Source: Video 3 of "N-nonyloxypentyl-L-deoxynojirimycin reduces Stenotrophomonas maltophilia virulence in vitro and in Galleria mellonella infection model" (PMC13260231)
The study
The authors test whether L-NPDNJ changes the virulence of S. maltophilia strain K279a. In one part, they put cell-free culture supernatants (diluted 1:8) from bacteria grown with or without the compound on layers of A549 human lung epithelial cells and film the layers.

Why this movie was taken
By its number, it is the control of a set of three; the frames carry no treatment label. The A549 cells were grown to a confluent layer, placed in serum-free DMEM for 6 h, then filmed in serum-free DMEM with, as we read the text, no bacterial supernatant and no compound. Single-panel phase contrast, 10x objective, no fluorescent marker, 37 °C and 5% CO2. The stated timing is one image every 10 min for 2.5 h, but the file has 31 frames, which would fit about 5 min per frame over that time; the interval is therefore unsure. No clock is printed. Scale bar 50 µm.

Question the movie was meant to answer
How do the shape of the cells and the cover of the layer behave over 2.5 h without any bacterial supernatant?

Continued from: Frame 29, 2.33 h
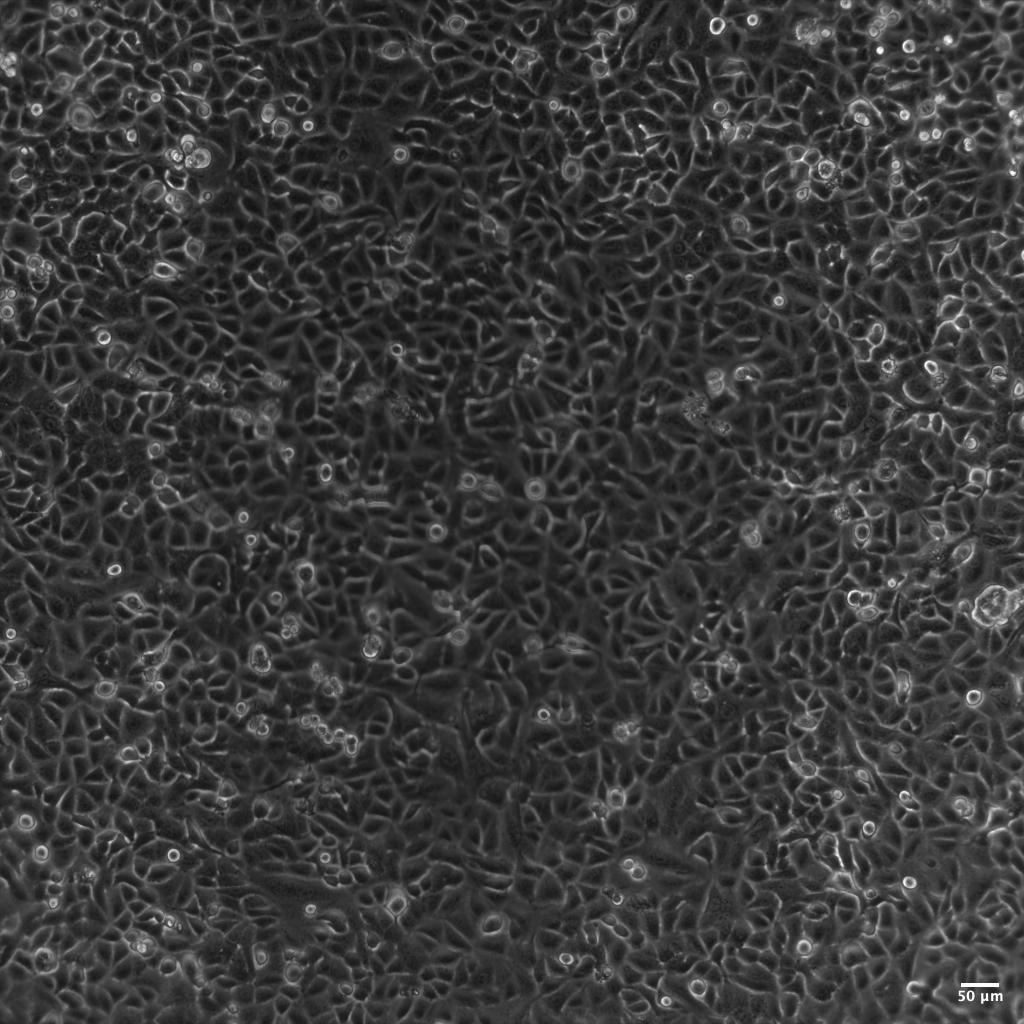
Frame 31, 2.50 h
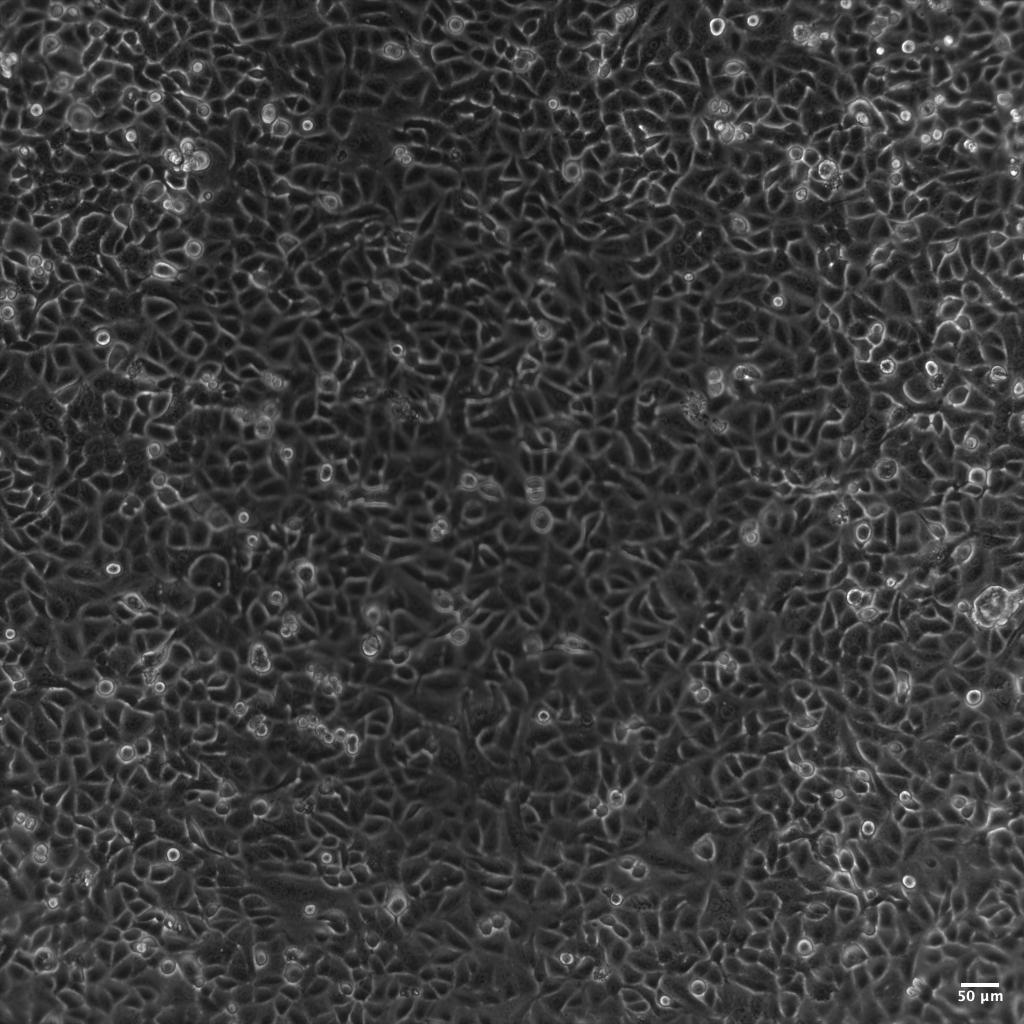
The layer ends as it began, closed and attached, with mitosis still running. Near the middle of the sheet, one round cell splits by 2.42 h and its daughters are already losing their rounded outline by 2.50 h. A cell just below rounds up within that first frame and stays single. Near the lower edge, an oval cell lengthens and then becomes a touching pair, as expected when the actomyosin ring contracts after anaphase. Other round cells become pairs toward the top and near the left edge, while older pairs below centre merge into the layer, probably by rebuilding integrin adhesions. In the close-up, a cell beside the upper cluster draws in, probably entering mitosis.

The older granular patch still opens no gap. Over the whole movie, many cells round up, but rounding stays scattered, is often followed by division and respreading, and never spreads to neighbours. If this is the control, serum-free medium alone does not dismantle the layer over this period; sheet-wide rounding or gaps would need another cause.

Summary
A549 cells form a closed sheet in which integrin and cadherin adhesion balance actomyosin tension. The layer starts at 0.00 h as flat, joined polygonal cells with scattered round ones, and ends at 2.50 h much the same. In between, individual cells keep passing through mitosis: more than 40 divisions can be followed in this field. A flat cell draws in over about two or three frames, probably as focal adhesions loosen and the cortex stiffens. It stays round for about five frames (range three to eight in some two dozen cells timed by eye), then lengthens and splits, as expected of anaphase and ring contraction. Daughters take about six more frames (four to ten) to lose their bright rims and flatten, probably by rebuilding adhesions. Splitting is seen from 0.17 h to the last frame, with respreading clear by 0.67 h. Neighbours stay flat and joined around each event, so local release of adhesion does not spread. Some round cells neither divide nor flatten and may be dead, arrested or loosely attached. At 5 min per frame the round phase lasts about 25 min and respreading about 30 min; at the stated 10 min, every duration doubles.

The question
The movie answers this clearly at the level of the layer, if it is the control. A549 cells keep their flat, joined shape and continuous cover: the frames at 0.00, 0.67, 1.33, 2.00 and 2.50 h show no expanding cell-free gap and no wave of rounding. The smooth, texture-free area that would mark bare substrate stays near 0.9% of the field throughout. In the companion movie with supernatant from untreated bacteria, the same measure climbs from about 1% to 13%, with gaps spreading after about 1.7 h on the same frame scale; with supernatant from L-NPDNJ-treated bacteria it rises later, to about 3%. Rounding here is scattered, and much of it ends in division and respreading. The answer is partial for fine detail: phase contrast does not report junction proteins or adhesion strength, and narrow clefts are hard to judge. One field, with no treatment label and an unsure interval, cannot show reproducibility.

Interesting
First, cells keep entering mitosis to the end, more than 8 h after serum removal if filming followed directly. In other human cells, those near enough to mitosis when mitogen signalling stops still divide before CDK2 activity decays (PMC10338338); KRAS-driven signalling in A549 may also sustain cycling. I am confident of division, not of its cause. EdU labelling with FUCCI imaging, with and without serum or a MEK inhibitor, would test this.

Second, a few small round cells, including one in the upper middle, persist from 0.00 to 2.50 h without dividing or flattening, far longer than the usual round phase. They may be arrested in mitosis, or be dead or extruded cells resting on the sheet. One of them, below centre, shifts across a dividing neighbour, which favours a loose cell on top. H2B-GFP, a viability dye and confocal sections would separate these.

Third, right of centre a broad flat cell turns granular within one frame, at 1.17 h, shortly after a small neighbour did so. Its outline persists, its texture keeps changing, and no gap opens. Probably a dying cell blebs while neighbours keep the sheet sealed, although loose debris trembling on its surface is not excluded. A caspase-3 reporter with membrane and actin labels would decide.

